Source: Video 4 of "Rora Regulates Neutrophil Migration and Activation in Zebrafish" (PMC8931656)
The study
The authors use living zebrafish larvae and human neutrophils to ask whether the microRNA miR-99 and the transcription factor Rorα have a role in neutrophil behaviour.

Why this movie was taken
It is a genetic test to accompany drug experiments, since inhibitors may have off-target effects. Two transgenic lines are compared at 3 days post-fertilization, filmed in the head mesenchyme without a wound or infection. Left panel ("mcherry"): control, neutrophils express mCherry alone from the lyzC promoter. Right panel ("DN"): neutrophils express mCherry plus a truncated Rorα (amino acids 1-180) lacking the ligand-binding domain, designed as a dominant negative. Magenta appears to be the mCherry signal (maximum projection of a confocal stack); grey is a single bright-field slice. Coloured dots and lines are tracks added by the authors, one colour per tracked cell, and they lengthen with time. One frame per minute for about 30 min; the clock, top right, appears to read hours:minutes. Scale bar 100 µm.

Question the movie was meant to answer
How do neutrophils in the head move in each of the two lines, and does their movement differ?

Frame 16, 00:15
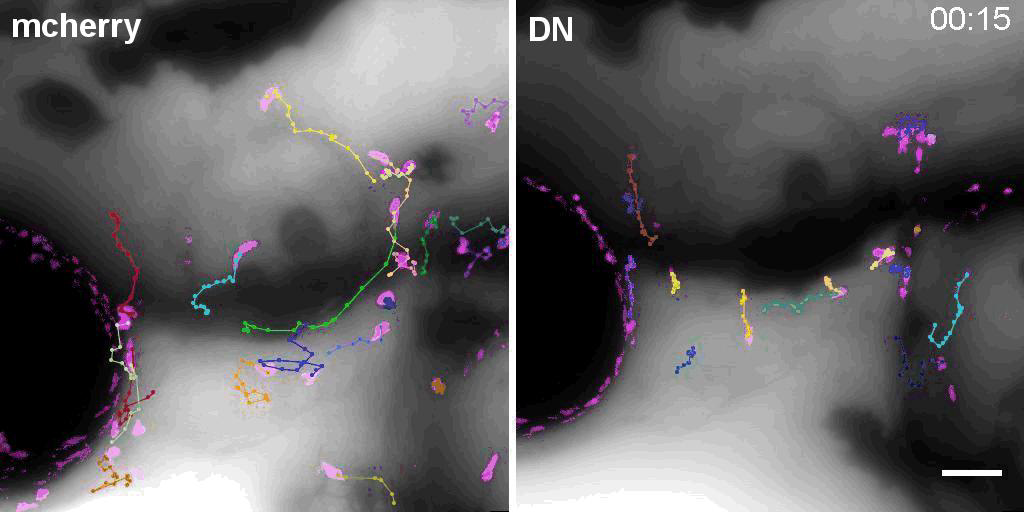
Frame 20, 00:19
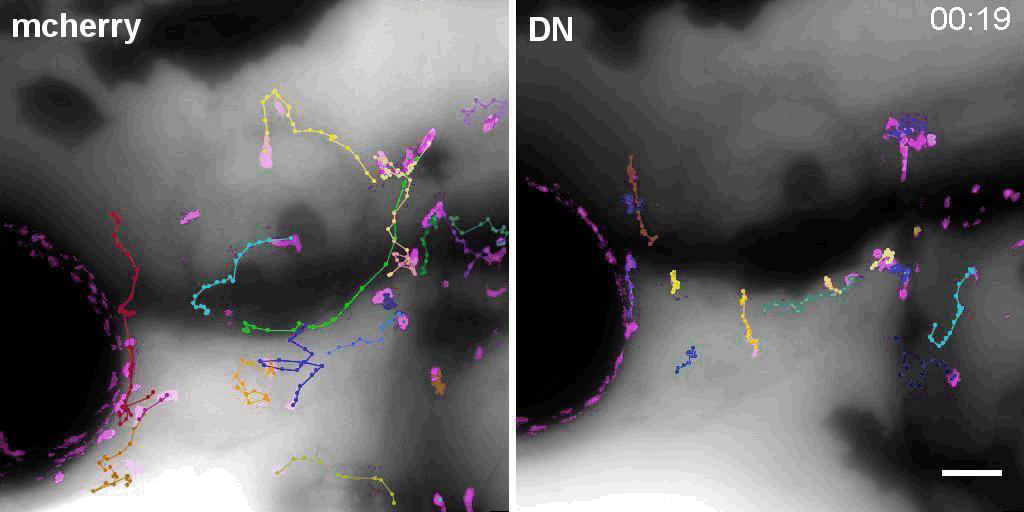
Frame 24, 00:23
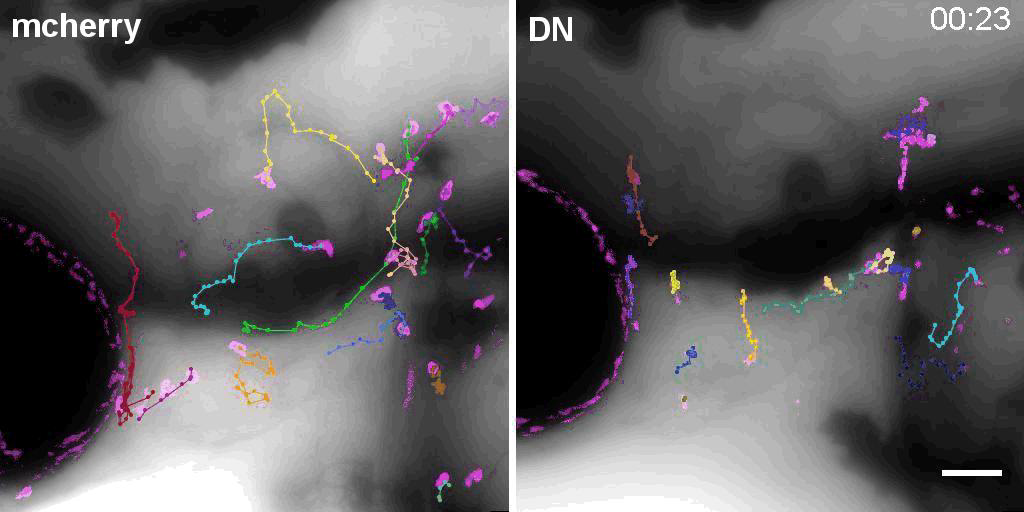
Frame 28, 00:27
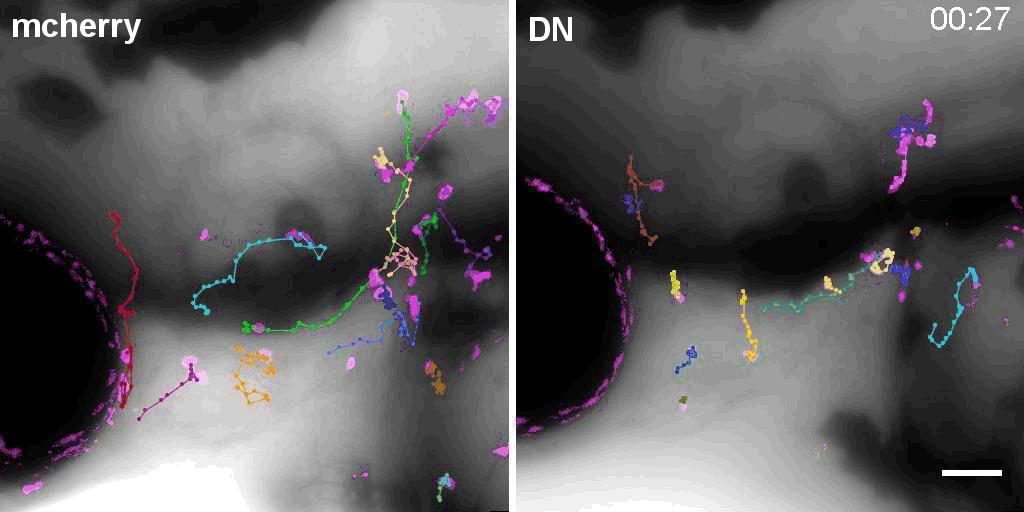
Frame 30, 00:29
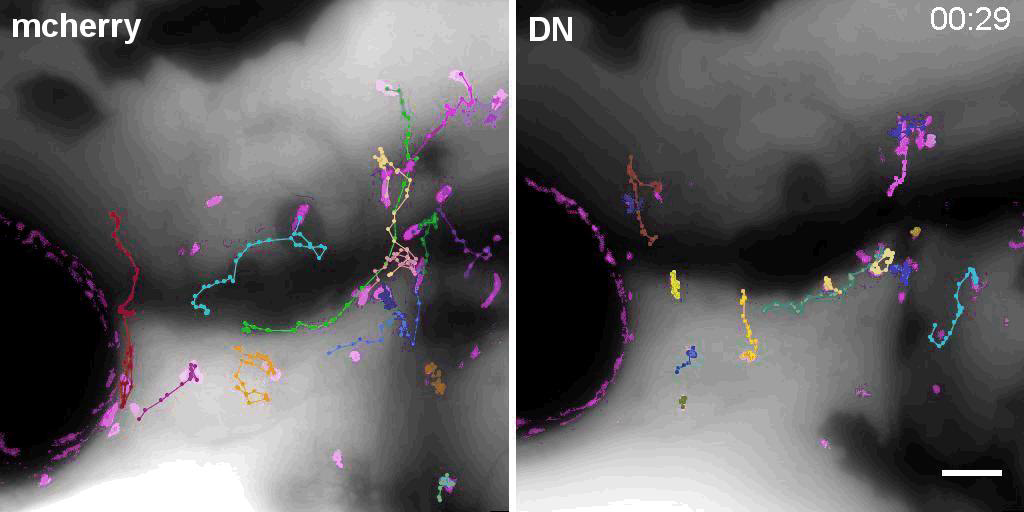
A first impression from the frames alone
DN neutrophils leave a dorsal group and come back to it, as if it were a home site. One cell stands clear ventrally at 00:13-00:14 and rejoins by 00:16; another passes out dorsally by 00:23 and returns to the group's edge by 00:28-00:29. The group remains in place throughout, although cells within it can plainly crawl. Two returns to one site look less like lack of motility than like failure to disperse. The site could retain cells through adhesion, a niche, debris or a vessel pocket, or DN cells could have stronger mutual adhesion (guess). Control neighbours behind the ear instead shed cells that moved on. A single group in one larva cannot link this to truncated Rorα.

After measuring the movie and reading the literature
Neutrophils step out of a cluster and back
In one fish larva carrying the disabling Rorα fragment, two neutrophils step out of a small cluster behind the ear and come back to it or its edge while a third stays out, and since one control cell in another movie made a similar trip, three events in one larva cannot show a "home site" or a gene effect.

Behind and above the ear of the DN larva, a group of touching neutrophils keeps its place for half an hour while its members crawl. The panel does not drift. Area suggests four to six cells (inferred).

Three cells depart. The first, or a long lobe of it, grows out ventrally from frame 5, is separate at frames 14-16 and merged by frame 17, about one cell length beyond the edge. The second is clearer: an isolated body from frame 23, 71 µm from the group centre at frame 26, back at the edge by frames 29-30, still 41 µm from the centre when the movie stops. The third, which the first reader missed, goes ventrally under the authors' pink track and is about 95 µm away at the end. So two of three return, one of them only to the edge.

Does this mean a home site, or an effect of truncated Rorα? The needed test, several DN and control siblings, cannot be run: there is one DN head movie. The controls are mixed. At the matched site in the mCherry panel two tracked cells left and neither came back; another cell that I first took for a round trip fails on measurement. Both points agree with the first reader. On the other side, the vector larva of Video_1 has a group that lasts all 30 frames; one cell goes 58 µm past its centre and is back to 29 µm two minutes later, and another leaves for good. Returning to a group is thus possible without the DN, shown by one event. A lasting clump also sits in the VPR66 panel, without a followed round trip, whereas SR3335 and roraa-knockout cells hardly move.

A random-walk model predicts few returns, at most about one in five, but neither DN return meets its strict rule, so it settles nothing.

The dorsal cell moves about 9 µm/min, near the control mean read from Figure 5E. The paper reports disrupted polarity in DN neutrophils, and its filmed DN cell pushes out and withdraws a front. Front reversal is the plainest explanation, though inferred; a local lure remains possible. Reversal of normal head neutrophils at this age is already published (PMC5897731).

The paper plots only velocity. A detail for its readers: the ventral cell's track vanishes at frame 14, before its return, and the dorsal cell carries no track in frames 23-30. Verdict: real movements, incompletely described; home site and gene effect undecided, and unlikely to be distinctive.

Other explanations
1. Local lure or niche independent of genotype (vessel pocket, debris, macrophage, small swarm): about 25%. For: the group keeps its place for 30 min while members crawl. Against: excursion 3 leaves; no wound; no marker to test it.
2. DN-specific adhesion or failure to disperse: about 7%. For: 0 of 2 returns at the matched control site against 2 of 3 by eye in DN; another lasting clump occurs in a larva given VPR66, a RORα/γ inverse agonist. Against: a lasting group with one return in vector control; SR3335 and roraa-knockout cells are near-static and mostly scattered. Adhesion genes could not be checked, as the gene datasets were not available; Figure 7 panels viewed name no adhesion category that I could read.
3. Identity, projection or overlay artefact: about 8%. Excursion 1 could be a long protrusion pulled back; excursion 2 is well separated in frames 23-28, which argues against it there.

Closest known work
PMC5897731 (opened, passages): nearest. 3 dpf head-mesenchyme neutrophils, with one filmed reversing direction during random migration (its Movie 3). Same place, age and behaviour; no Rorα, no group. 
PMC8931656 (opened; source): same movie, velocity and polarity only.
PMC6856356 (opened, passages): clustering and dispersal at zebrafish wounds, with Cxcr2 promoting bidirectional motion; differs in having a wound.
PMC3413999 (opened, passages): departure from a tail wound is better described as diffusion than drift; wounded.
PMC6684839 and PMC8298094 (search listings only): CXCR4 retention and neutrophil swarms at injury sites.
What is left as new: only that such reversals occur at a standing group in an unwounded DN larva, three events. The one search on ROR alpha with neutrophil adhesion or clustering gave only the source paper as relevant.

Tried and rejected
Drift and duplicate frames as causes: excluded for the DN panel. The control panel registration estimate shifts up to 10 px, so control positions carry that uncertainty. The control cell at (466,122) as a round trip: measured and dropped. Random-walk null: does not discriminate, because neither DN return meets its criterion. Automatic splitting of the group: failed because bodies and overlay merge. VPR66 clump as a repeat: it lasts, but no clear departure and return could be followed at the frames shown. Rates by genotype: not computed, one DN larva.

